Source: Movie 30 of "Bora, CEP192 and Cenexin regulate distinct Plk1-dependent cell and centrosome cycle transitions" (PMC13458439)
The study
The authors remove or inhibit Plk1, its activators or Aurora A in human hTERT-RPE1 cells and follow cell-cycle stages.

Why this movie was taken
Cells with endogenously tagged mRuby-PCNA were synchronised in G1 with the Cdk4/6 inhibitor palbociclib, then filmed with inhibitor around S-phase entry. PCNA is a nuclear replication protein: diffuse and low in G1, punctate at active replication forks in S, more uniform and brighter in G2. The methods also list a DNA dye (SPY505-DNA) and SiR-tubulin; which dye is shown in green or red is not stated. Single panel, one frame per 10 min; printed clock 03:00 to 11:50 (h:min), its zero not stated. Scale bar given as 5 µm for the related movies.

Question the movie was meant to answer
How does the nuclear PCNA pattern behave over time in cells under this treatment, and when, if at all, does it change?

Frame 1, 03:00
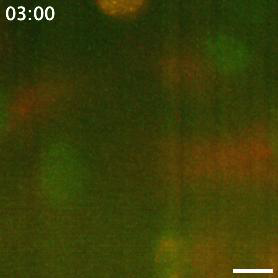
These are human RPE1 cells, a non-transformed epithelial line, carrying mRuby on their own PCNA. PCNA is the ring-shaped clamp that tethers DNA polymerase to its template. In G1 it is scarce; its rise marks the G1/S border in these cells (PMC5464964). Once origins fire it is loaded at forks and gathers into foci, then disperses again in G2. Palbociclib blocks Cdk4/6, keeping Rb active and holding cells before S phase. Aurora A is best known for activating Plk1, with Bora, before mitosis. The test here, probably with MLN8237, is whether cells lacking its activity still enter and complete replication.

In the study's DMSO movie PCNA shows in both display channels at once, so a signal shared by both is most likely PCNA here too; nuclei in one channel only probably show DNA dye, and the cytoplasmic patches tubulin. At 03:00 two smooth, oval nuclei show DNA but almost no PCNA, as expected for G1. Not all cells are at this stage: a nucleus cut off by the upper edge is rich in PCNA with small bright points, probably in S phase, and a fainter PCNA-bearing nucleus lies at the lower edge.

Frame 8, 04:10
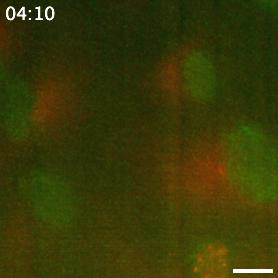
The nucleus at the lower edge is replicating its DNA: its PCNA, nearly smooth at 03:00, stands out as several coarse, bright foci from about 03:30 to 04:10 as the nucleus moves into fuller view. Loaded clamps clustered at forks would look like this, so S phase is already under way in at least one cell. The PCNA-rich nucleus at the upper edge leaves by 03:40.

The other cells crawl without changing their replication state. In the three cells where both structures are visible, the tubulin patch lies ahead of the nucleus in the direction of travel. One cell has moved in from the right edge with a bright point in its patch, probably the centrosome, just in front of the nucleus, which supports reading the patches as centrosomal microtubule arrays. In the upper cell the nucleus closes the gap to its patch, as if microtubule motors or actomyosin were moving it up behind the centrosome. These nuclei stay almost free of PCNA, consistent with G1. The incoming nucleus is larger and brighter only in the DNA-type signal, and the patch at its rim carries that signal alone, so it is probably compact chromatin and not a replication site.

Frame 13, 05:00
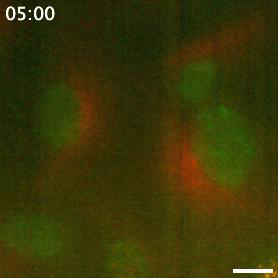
The cells keep migrating, and the replicating nucleus at the lower edge keeps its PCNA foci until it slips out of view around 05:00, so its S phase was sustained while it could be followed. Another nucleus enters from below at 04:30 with faint, nearly smooth PCNA.

The cell at the left edge brings its nucleus into view behind its tubulin patch, which narrows from a broad cloud to a crescent against the front of the nucleus. The large cell also draws its nucleus toward its patch. Both suggest nucleus and centrosomal microtubules advance as a unit, probably through motors linking them and actomyosin pushing from behind.

The upper cell weakens the simple rule that the patch marks the front: its nucleus drifts away and then partly back while the array moves around it and stretches into a band on the far side from the approaching large nucleus. It is probably repolarising, perhaps after contact, though cell edges are not visible.

The large nucleus, now wholly in view, has about twice the area of its neighbours and holds two to three times their DNA-type signal, so it may be tetraploid. It has almost no PCNA. It and the other PCNA-poor nuclei are consistent with G1.

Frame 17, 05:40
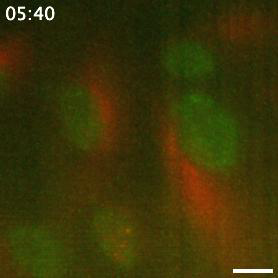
The lower nucleus shows that it is in S phase: as it comes further into view, its PCNA resolves from 05:20 into several small foci against a diffuse background, as clamps loaded at clustered forks would. Some of the gain may come from better focus, so the start of its replication is not fixed by this.

The other cells keep migrating and reshaping their microtubule arrays. The left cell still advances with its nucleus tucked behind its tubulin crescent, and the nucleus narrows, probably squeezed or tilted by the cytoskeleton. The large cell breaks that pattern: its nucleus moves toward the upper cell while the array lengthens into a wedge along its flank and extends behind it. This weakens the idea that nucleus and array advance as a unit in this cell; it is probably repolarising. The upper nucleus also moves off and turns, while the band beside it recedes and fades. Either its centrosomal array has separated from the nucleus, or the band belongs to a neighbour.

The large nucleus still has almost no PCNA; its rim patch varies in the DNA-type signal only. It, the left and the upper nucleus stay without foci, consistent with G1.

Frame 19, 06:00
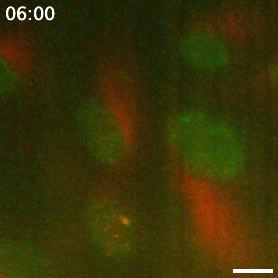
The lower nucleus is replicating vigorously: its PCNA foci sharpen and one large, bright cluster stands out by 05:50 and 06:00, with several smaller ones around it. A few large clusters are typical of later S phase in other cells (PMC3447815), so this cell is probably past early S.

The large cell appears to be finishing its repolarisation: its nucleus reverses, moving away from the upper cell and toward the tubulin wedge, which advances ahead of it. The upper nucleus moves toward a separate patch on its far side, which may be its own centrosomal array; this makes it more likely that the fading band noted earlier belonged to a neighbour. The left cell's nucleus keeps moving while its array thins along the leading flank and extends past one end, probably because nucleus and microtubules are sliding past each other.

The large nucleus's rim patch sharpens and a second spot appears along the same edge, but both lie in the DNA-type signal with no PCNA, so they are probably compact chromatin at the envelope. The large, left and upper nuclei show no replication foci and remain consistent with G1.

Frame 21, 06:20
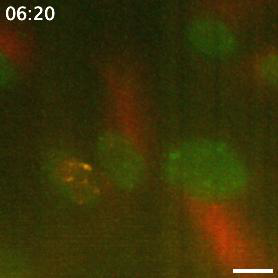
The granular nucleus carries its replication foci with it as it moves rapidly: it passes the left cell in the opposite direction, covering most of one nuclear length between 06:00 and 06:10, then slows as the two come side by side, possibly through contact. Its PCNA foci brighten and form a few large clusters, as in later S phase. Their arrangement changes during the move, probably because the nucleus turned, since foci fixed in chromatin should keep their mutual positions within one view.

In the left cell, the nucleus slides away from its tubulin array, which stays almost in place and now trails behind; this weakens the earlier reading that the array leads this cell. Actomyosin could be moving the nucleus independently, perhaps as the cell turns. The large cell keeps following its wedge, which also advances.

The large nucleus's rim spot persists with a fainter second spot, both in the DNA-type signal alone. The left nucleus shows one weak spot near its trailing end at 06:10 and 06:20, too little to call replication. Both are otherwise poor in PCNA, consistent with G1.

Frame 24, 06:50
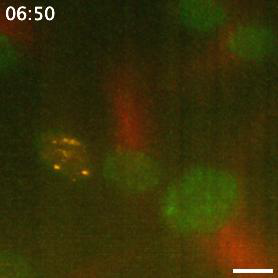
The granular nucleus reaches its most strongly focal state: by 06:50 its PCNA is drawn into a handful of large, very bright clusters, several at the nuclear edge. Few, large foci are characteristic of late S phase, when the last heterochromatin is copied (PMC3447815).

The large cell turns its nucleus as it draws it toward the tubulin wedge. The rim spot swings around steadily with the tilting nucleus while the wedge shifts the same way, so nucleus and centrosomal array are probably mechanically coupled, as nuclear-envelope linkers (LINC complexes) and dynein do in other cells. The spot behaves like something anchored in chromatin or at the envelope, but it is in the DNA-type signal and without PCNA, so it does not report replication; the fainter second spot is lost.

The left nucleus swings broadside to its still-trailing array and loses its single weak spot, so it has not begun sustained replication. A cell entering from the right carries its array ahead of a smooth nucleus, so front-positioned arrays recur but are not universal. These nuclei contain little PCNA, consistent with G1.

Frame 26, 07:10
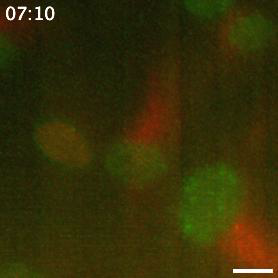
The granular nucleus finishes replicating: its PCNA foci become fewer and fainter by 07:00 and are gone at 07:10, leaving a smooth, sharply bounded oval still filled with PCNA. Loss of focus would blur the nuclear outline and dim its diffuse signal, but the outline is crisp and most of the PCNA remains. The clamps have therefore most likely been unloaded as the last forks terminated, and the cell has passed from S phase into G2. A nucleus in the study's DMSO movie makes the same change over a similar 20 to 30 minutes.

The large nucleus narrows and follows its wedge, where a bright point, probably the centrosome, lies near the nuclear rim. Its rim spot fades and returns with a fainter one opposite; both are in the DNA-type signal and the nucleus still has almost no PCNA. The left cell, now lying between the granular nucleus and the large one, moves its nucleus little while its array pivots toward the large cell and begins to overlap it, probably as its centrosomal microtubules reorient. Its nucleus has no foci.

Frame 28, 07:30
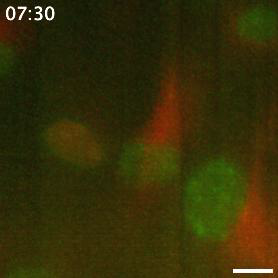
The cells are reshaping their microtubules around their nuclei, and the formerly granular nucleus stays smooth, so its loss of PCNA foci was lasting and not a brief focal dip. Its PCNA is evenly spread and about as bright as at 07:10. That fits early G2, where the clamp is off the DNA but not destroyed.

The large cell stretches its tubulin wedge into a taper along the nuclear flank, so the array lies beside the nucleus rather than ahead of it. The central cell, the one first seen at the left edge, sharpens its array into a similar spike, and nucleus and array shift together toward the large cell. This is the coupling expected if motors and envelope linkers hold the two together, though most nuclei drift the same way, so crowding or slight stage movement may contribute. Its tubulin signal also covers part of the nucleus, probably microtubules draped over it or an overlapping cell, which would hide any small change in its PCNA.

The large nucleus's rim spot sharpens, then fades again in the DNA-type signal, and it remains without PCNA, consistent with G1.

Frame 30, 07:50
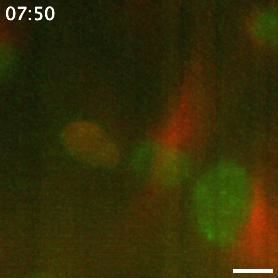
The central cell's tubulin array now forms one long band crossing its nucleus and emerging as a faint tail beyond it, while its main taper tilts toward the large cell. The DNA-type signal remains a single oval, so this is one nucleus with microtubules draped across it, not two nuclei. The microtubules could be bundled along the cell's own stretched body, or belong to an elongated neighbour lying over the nucleus, so my reading of motor-driven coupling within one cell is less secure.

The large cell's array draws in its tip and narrows against the nuclear flank as the nucleus tapers at one end, probably from cytoskeletal pressure or tilting. Its rim spot persists, briefly joined by a second, in the DNA-type signal only; with almost no PCNA this nucleus is still consistent with G1. The formerly granular nucleus stays smooth and about equally rich in PCNA, as expected in G2. Most nuclei again shift the same way, but by unequal amounts, so stage drift alone cannot account for it.

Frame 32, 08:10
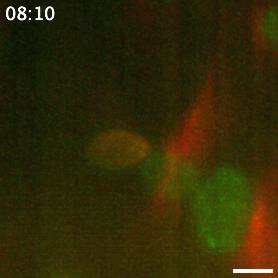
The formerly granular cell, its replication finished, drives its nucleus toward the central cell, moving further in the second 10 minutes than in the first and swinging its long axis into line with travel, as cytoskeletal forces could do. Cells at opposite edges leave in opposite directions, so they are moving themselves rather than all being carried by the stage. PCNA stays evenly spread in the nucleus with no foci, consistent with G2. A thin fringe of DNA-type signal trails along one side, probably an optical offset or blur, and does not change that reading, which rests on the lost PCNA foci.

The tubulin band across the central nucleus narrows, and its far tail strengthens, forming one continuous spindle-shaped structure. This favours an elongated neighbour lying over the nucleus, or bundled microtubules, over a compact centrosomal array. The DNA beneath it remains one oval.

The large nucleus keeps its single rim spot in the DNA-type signal; a brief streak near its flank is gone 10 minutes later. It stays almost without PCNA, consistent with G1.

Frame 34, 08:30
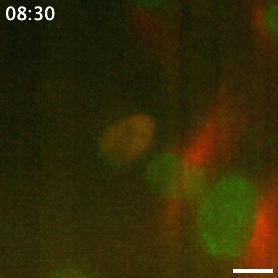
The formerly granular cell stops closing on the central cell and turns away: its nucleus slows, rounds up, then swings into a new orientation while the gap between them widens, as if the cell were repolarising near its neighbour. Its PCNA stays free of foci and looks slightly brighter as the nucleus rounds up, which a thicker nucleus would produce without any new clamp. It remains consistent with G2.

In the centre, the tubulin band slides across the nucleus, leaving one side clear as a rounded lobe and covering the other. The two lobes are made by the overlying microtubules: in the DNA-type signal alone the nucleus is still a single oval with at most a shallow waist. The band's taper shortens and shifts toward the large cell, probably as its cell moves.

Another cell enters at the upper edge, its array ahead of its nucleus. The large nucleus's rim spot weakens into a couple of faint points in the DNA-type signal. No PCNA foci form in it or in the central nucleus.

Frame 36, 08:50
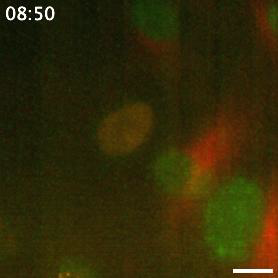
A replicating nucleus shows briefly at the lower edge: bright grains of PCNA appear there at 08:40 and 08:50 beside diffuse DNA-type signal. They probably belong to an S-phase nucleus lying mostly outside the field, which adds another cell that is copying its DNA under the treatment.

The cell at the upper edge brings its nucleus forward behind its tubulin array. The nucleus advances further than the array, so the gap closes and the array flattens against its front, probably as motors or rear actomyosin contraction move the nucleus up to the centrosome.

In the centre, the uncovered side of the nucleus looks like a rounded nucleus in its own right, while the band and far tail fade and shift toward the large cell. The DNA-type signal continues across under the band, so this is still one nucleus.

The formerly granular nucleus keeps backing away slowly, smooth and rich in PCNA, consistent with G2. The large nucleus keeps its DNA-dense rim spot and has almost no PCNA, consistent with G1.

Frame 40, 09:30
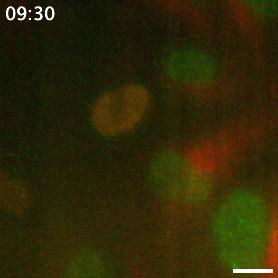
The cell from the upper edge keeps driving its nucleus forward, faster after 09:10. The tubulin array stays along the front of the nucleus but thins, and the nucleus broadens across the direction of travel, as if rear contraction were pressing it against the front cytoskeleton.

The formerly granular nucleus backs further away and develops a dark central zone, probably a nucleolus, which holds little PCNA, coming into focus. Another PCNA-bearing nucleus enters at the left edge at about 09:10; by 09:30 it is faintly mottled, too cut off to stage.

At the lower edge the PCNA grains fade at 09:00 and are gone by 09:10, leaving a smooth nucleus with DNA-type signal and almost no PCNA. A nucleus that had just finished S phase should still be full of diffuse clamp, so the grains more likely belonged to another cell that moved out of view.

In the centre, the array withdraws from the right side of the nucleus and swings sideways, and the apparent boundary between lobes blurs, as expected for one nucleus being uncovered. The large nucleus keeps its rim spot and shows a few faint interior grains from 09:20, all in the DNA-type signal, so they are chromatin texture and not replication foci.

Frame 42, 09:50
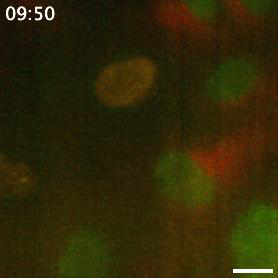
The PCNA-bearing nucleus at the left edge shows itself to be replicating: faintly mottled at 09:30, it gains a bright spot at 09:40 and holds several foci by 09:50, as clamps loaded at clustered forks would. Part of this may be the nucleus coming into view and focus, so the foci may be older than they look. The formerly granular nucleus stays smooth and rich in PCNA, consistent with G2; it retreats faster, moving most between 09:30 and 09:40, and its dark centre fills in, as a nucleolus leaving focus would.

The large nucleus loses its faint interior grains while leaving the field. It has kept almost no PCNA throughout its time in view, so it never visibly left G1.

The upper cell turns sideways, its nucleus speeding up after 09:40 away from its retreating neighbour, while another cell enters with its tubulin array ahead. In the centre, the array broadens beside the nucleus and the two sides merge into one smooth oval, now that microtubules no longer cover it.

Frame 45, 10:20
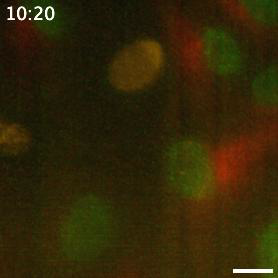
The left-edge nucleus keeps its PCNA foci, and their signal brightens, as it moves, so it is in S phase and not showing a brief focal flicker. It becomes more compact, probably as less of it lies in view.

The central cell separates its tubulin array from most of its nucleus: the nucleus rounds up between 10:10 and 10:20 while the array compacts beside it. A few fine points of PCNA then appear in it. They are barely more than in PCNA-poor nuclei, so they do not yet establish S-phase entry.

The formerly granular nucleus turns toward the incoming upper cell and gains a brighter cap on that side from 10:10, without discrete foci; local thickening or tilt is likelier than renewed replication. Its diffuse PCNA is now roughly 40% above its level just after the foci vanished, which fits clamp accumulating in G2, though clearing haze may contribute.

The incoming cell's nucleus slides past its array, which ends up along its flank, again showing that the array need not lead. The lower nucleus moves into view smooth and almost without PCNA, consistent with G1.

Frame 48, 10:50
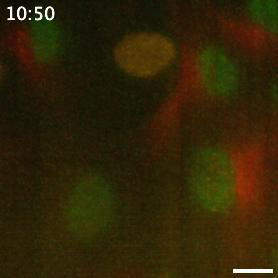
The central cell gives its first signs of starting replication: several fine points of PCNA now recur inside its nucleus, with one at the lower rim from 10:30. They are more numerous than in PCNA-poor nuclei but still sparse and shifting, so early S phase is likely rather than certain. Its nucleus lengthens and moves steadily toward its tubulin array, which also advances, losing its long tail and flattening against the nuclear flank by 10:50. Motor-linked coupling fits.

The lower nucleus begins to accumulate PCNA: the clamp, almost absent at 10:20, now fills it faintly and evenly. Such a rise marks the G1/S border in these cells (PMC5464964), so it may be preparing to replicate.

The formerly granular nucleus loses its bright cap as it turns and lengthens, supporting tilt rather than renewed replication; it stays smooth, as in G2. The replicating nucleus at the left edge moves almost out of view with its foci still present at 10:30.

The upper cell extends its array well past its nucleus into a long, curved process, probably microtubules filling a protrusion that steers it between neighbours.

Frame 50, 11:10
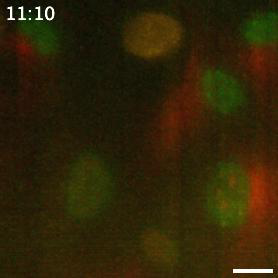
The central cell organises its PCNA into stable foci for the first time: in place of scattered fine points, two or three coarser patches take shape by 11:00 and strengthen by 11:10. They keep their places as the nucleus moves, as fork clusters anchored in chromatin should. DNA-type signal is weak there, so they may lie at the edges of nucleoli, which become PCNA-rich in the middle of S phase in other cells (PMC3447815). S phase is now the favoured reading. The array travels with this nucleus and narrows against its flank, as in a still-coupled pair.

The lower-left nucleus continues to fill with diffuse PCNA, without foci, while its DNA-type signal stays level, as a cell nearing the G1/S border would.

The upper cell draws its nucleus away from the formerly granular neighbour, while its long microtubule process shortens and broadens, probably as the cell turns. That neighbour retreats, smooth, its diffuse PCNA about half again as bright as when it lost its foci. Part of that gain may be optical, but it fits G2. Another PCNA-bearing nucleus enters from below without foci, too little seen to tell late G1 from G2.

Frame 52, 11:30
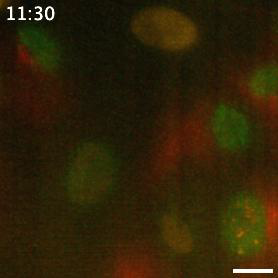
The central cell is replicating: its coarse PCNA patches sharpen by 11:20 and by 11:30 are joined by more small, bright foci, roughly half a dozen distinct ones among finer grains. They stay inside the nucleus as it moves, and diffuse PCNA fills the space between them. Clamps are therefore gathering at clustered forks, and Aurora A inhibition, if that is the treatment, has not prevented it in this cell. Better focus may add to the sharpness, so the exact start stays provisional.

The lower-left nucleus gains a little more diffuse PCNA, still smooth, and now stands out clearly from background it could not be told from an hour earlier. That fits a cell approaching S phase.

The upper cell rounds its turning nucleus, which remains nearly free of PCNA; its faint mottling at 11:30 is in the DNA-type signal. The formerly granular nucleus lengthens and the nucleus that entered from below narrows, both filled with PCNA and without foci, as cytoskeletal reshaping would produce.

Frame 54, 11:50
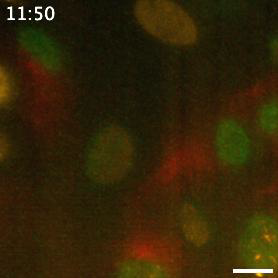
The central cell keeps its PCNA foci to the end of the movie, so it has entered S phase. From 11:30 to 11:50 the foci hold roughly the same arrangement as the nucleus moves toward the edge, which fits chromatin-anchored sites. The finest grains become less distinct while a few clusters brighten into irregular clumps, probably neighbouring fork clusters growing or coming into focus.

The lower-left nucleus ends with PCNA well above background and evenly spread: the clamp has accumulated without loading into visible foci, as expected just before or at S-phase entry.

Two more PCNA-rich nuclei come in at the left edge by 11:50, one the brightest since the opening frames, too cut off to show a pattern. The nucleus from below shows one spot only at 11:40. The formerly granular nucleus turns, still smooth, as in G2, and the upper nucleus stays almost without PCNA. Another cell entering from below has its array ahead of its nucleus, which shows a faint spot, too incomplete to stage. Different cells thus show G1, S and G2 patterns side by side; no complete S phase was followed, so any delay caused by the treatment cannot be judged here.

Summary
RPE1 cells accumulate PCNA at the G1/S border, load it at replication forks as foci in S phase, and disperse it again in G2. The signal shared by both display channels is most likely PCNA, since in the study's DMSO movie it fills a nucleus and then gathers into foci; nuclei in one channel only probably show DNA dye, and the cytoplasmic patches tubulin.

Synchronised with palbociclib and probably under Aurora A inhibition, the cells migrated while standing at different stages. At 03:00 two nuclei were PCNA-poor, as in G1, but one at the lower edge showed S-phase foci from about 03:30 to 05:00. The granular nucleus had foci from 05:20, with large late-S clusters by 06:50, lost them by 07:10, and stayed smooth and PCNA-rich to 11:50. A left-edge nucleus had foci from 09:40 to about 10:30. The left cell, later the central one, showed no foci until fine points from 10:20, coarse patches at 11:00 to 11:10 and clear foci from 11:20 to the end. The lower-left nucleus gained diffuse PCNA from about 10:30 to 11:50 without foci. The large nucleus never showed appreciable PCNA.

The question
Both expected changes in PCNA pattern occur. Diffuse became punctate in the central nucleus between about 10:20 and 11:20: S-phase entry. Punctate became diffuse in the granular nucleus between 06:50 and 07:10: S-phase exit into G2. Its diffuse PCNA then rose by about half by 11:10, though DNA-type signal in other nuclei rose by 20 to 25% over parts of the movie, so some of this may be optical. The lower-left nucleus, rising from almost no PCNA, was probably at the G1/S border. The treatment, if it is Aurora A inhibition, therefore blocks neither focal assembly nor completion of S phase in every cell. The DMSO movie shows the same two transitions. Delay cannot be judged: too few cells are seen, the clock zero is unknown, and no cell is followed through a whole S phase.

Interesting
First, cells filmed together spanned G1, S and G2 patterns (for example 06:20 and 11:50). Either the palbociclib arrest was incomplete or cells left it at very different times, perhaps more so with inhibitor. Confidence is high for the spread, low for its cause; test by scoring many cells in DMSO and inhibitor from a common release time.

Second, PCNA rose for about an hour in the lower-left nucleus without foci, and in a DMSO nucleus PCNA likewise rose before clear foci formed. Clamp supply may precede visible loading, or early foci may be too fine to resolve. Confidence is moderate; test with EdU pulses and confocal stacks.

Third, the large nucleus held two to three times its neighbours' DNA-type signal but almost no PCNA, so it may be a tetraploid cell resting in G1. Confidence is low; test with calibrated DNA content and p21 staining.

Fourth, nuclei and arrays sometimes separated: the left cell's nucleus left its array behind around 06:20, while the large cell's nucleus followed its wedge. Nucleus–centrosome coupling may loosen during turning. Confidence is moderate for the movement, low for the mechanism or any drug effect; test with centrosome and membrane markers, LINC disruption and DMSO controls.

